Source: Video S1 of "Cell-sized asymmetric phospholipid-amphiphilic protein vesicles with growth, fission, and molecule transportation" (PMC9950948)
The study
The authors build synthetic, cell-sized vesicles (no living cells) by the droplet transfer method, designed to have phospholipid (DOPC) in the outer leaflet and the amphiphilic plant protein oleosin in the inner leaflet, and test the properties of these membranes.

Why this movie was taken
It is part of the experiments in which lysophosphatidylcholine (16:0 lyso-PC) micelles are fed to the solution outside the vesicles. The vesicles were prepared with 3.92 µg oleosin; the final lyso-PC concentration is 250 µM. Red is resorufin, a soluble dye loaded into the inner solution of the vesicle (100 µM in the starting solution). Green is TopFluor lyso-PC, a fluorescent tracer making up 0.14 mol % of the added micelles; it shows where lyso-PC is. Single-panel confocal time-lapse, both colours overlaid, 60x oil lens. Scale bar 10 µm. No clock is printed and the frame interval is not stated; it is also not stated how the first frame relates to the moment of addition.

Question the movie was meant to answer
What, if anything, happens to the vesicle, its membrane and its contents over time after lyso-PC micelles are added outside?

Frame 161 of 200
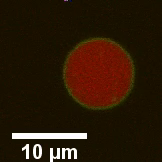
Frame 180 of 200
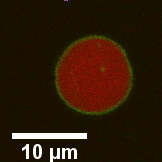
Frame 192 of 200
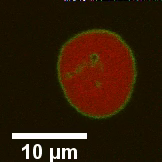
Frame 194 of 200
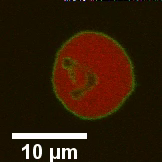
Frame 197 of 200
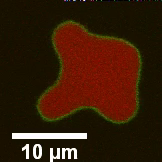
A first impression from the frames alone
The membrane's bending preference seems to run continuously from inward to outward, with inward tube width as its readout. Seen in frames: internal TopFluor structures first appear as spots and thin strands (158–188). They become a ring about 1 µm wide (192), hollow segments 1.2–1.6 µm wide (194), and just before frame 197 one ring about 2.4 µm wide. They then vanish as the outline becomes a star, and outward compartments form at 198. Established: in curvature-elasticity models a narrow inward tube reflects strong inward spontaneous curvature or leaflet-area difference, and weaker inward preference gives wider tubes. Inference: the membrane starts with an inward bias, perhaps from oleosin in the inner leaflet or from unequal solutions. Lyso-PC entering the outer leaflet then cancels and reverses it, so coarsening, eversion and budding form one trajectory. This would explain why a lipid expected to bend membrane outward is first accompanied by inward folds.

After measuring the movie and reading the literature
Inner membrane tubes widen, vanish, then vesicle divides
In one filmed vesicle fed a one-tailed lipid from outside, thin tubes grew into its interior, stayed thin, then swelled roughly five-fold within about ten seconds and vanished as the vesicle turned star-shaped and separated into three visible compartments; why they widened was not tested.

First, what could not be shown. Bending preference was not measured, tube width was not imaged in 3D, and resolved widening appears in only 1 of 2 dividing vesicles filmed. In the second, strands remain narrow until a surface pocket opens and focus is lost.

In the main vesicle the tubes are real. No lumen membrane is detected in 44 sampled frames from 1-130; spots and threads are present in every frame 158-196. Wide ones exclude the soluble dye (depth 0.91 at frame 196), so they hold dye-free, presumably outside, fluid. To avoid mistaking focus for width, I divided missing dye by membrane signal, calibrated on the outline. Apparent diameter shows no resolved trend up to frame 191 (about 0.3 um at 189-191), then reads 0.50, 0.65, 0.82, 1.10 and 1.45 um in successive frames. This rise survives six mask settings; the early values do not hold as well. Ring diameters rise from 0.8 to 2.0 um, so the trend is firmer than the absolute scale. Figure times give about 2 s per frame.

Lumen membrane falls from 156 to 117, 67 and 0 units in frames 194-197 while the outline expands from 5332 to 7036 pixels squared. Stored membrane probably moves to the surface just before the star and separation. The three visible compartments do not exceed the starting volume, so the apparent growth is mostly reshaping.

The reader's 'continuously' fails: width is flat, then runs away, while rim TopFluor hardly changes (147 to 160). The order of shapes fits rising leaflet area difference, and PMC6081385 links thin and thick inward tubes to strong and relaxed asymmetry. Relaxation or reversal of curvature preference is therefore my preferred cause at about 0.5; an instability or tube coalescence explains the runaway and the S2 result nearly as well.

Strands precede division in 2 of 2 dividing vesicles and are not convincingly seen in 2 of 2 non-dividing ones with little or no oleosin. The low-oleosin movie may end too early: its rim reaches only the level at which strands begin here. Oleosin as source of inward bias is untested.

The paper pictures spots, holes and star in Figure 7B, but the text read never describes or measures tubes; Figures S17, S19, S20 and the tables remain unopened. This is a new case of a known kind. Fast 3D imaging of many vesicles with known osmolarity and oleosin dose would decide the cause.

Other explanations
1. Shape instability, tube coalescence or neck opening without a large change of preference (0.3). For: sudden runaway; flat rim TopFluor; fewer, wider holes at 195-196; S2 pocket opens while strands are still thin. Against: tubes at a fixed strong negative preference should lengthen rather than widen (established theory). May act together with the main explanation.
2. Pressure or volume effect (0.1). For: micelle addition may disturb osmolarity, unmeasured; visible final volume is somewhat lower. Against: same addition in S3/S4 without strands; lumen red stays 112-116 in frames 190-196, a mean that includes the tubes.
3. Focus or sectioning artefact (0.03). Against: consistent rise of a focus-resistant ratio and a dark depth of 0.91. The vesicle did shift near frames 131-137, before the widening.
4. Closed internal vesicles rather than open tubes (0.05). Against: thread forms at 182, 187, 190 and disappearance within one frame as the outline expands. Necks are not resolved.
5. Light damage (0.05). For: no unlit control. Against: S3/S4 were scanned without strands. Fig. S16 shows lumen signal without TopFluor or resorufin but was also scanned.

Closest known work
Nearest opened: PMC6081385 (in part). Asymmetric GUVs form inward tubes under 200 nm on deflation; after 26 h storage vesicles are floppy or have much thicker, resolvable tubes. Same: tube width reflects inward curvature preference. Left as new: widening of inward tubes followed within one vesicle by star shape and separation, over about 10 s, after lyso-PC feeding.
PMC4503622 (in part): bulky-head lipid insertion; stomatocyte, oblate, prolate, bowling pin ordered by area difference. Same framework, no tube series seen in passages read.
PMC6096984 (in part): light-driven area and curvature change with reversible outward buds.
PMC9224789 (review, keyword passages): no match found.
Abstract only: PMC10598287 (lyso-PC asymmetry stress buds large unilamellar vesicles), PMC7021675 (division by spontaneous curvature), PMC8564416 (luminal nanotubes as area reservoirs). Subscription papers on lyso-PC and GUV fission could not be searched.

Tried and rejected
Focus artefact: rejected by ratio and dark depth. First calibration gave nan from an empty bin and was redone. Smooth trend from 158: not supported; early values scatter. Width as gauge of TopFluor: rejected, rim nearly flat. Volume growth as source of the 1.7-fold outline: not supported by visible compartments. Widening before every division: not supported, S2 negative in plane. Matching control masks were often impossible in tube-rich frames (0 placements in 191-194). Osmotic cause: disfavoured, not excluded.

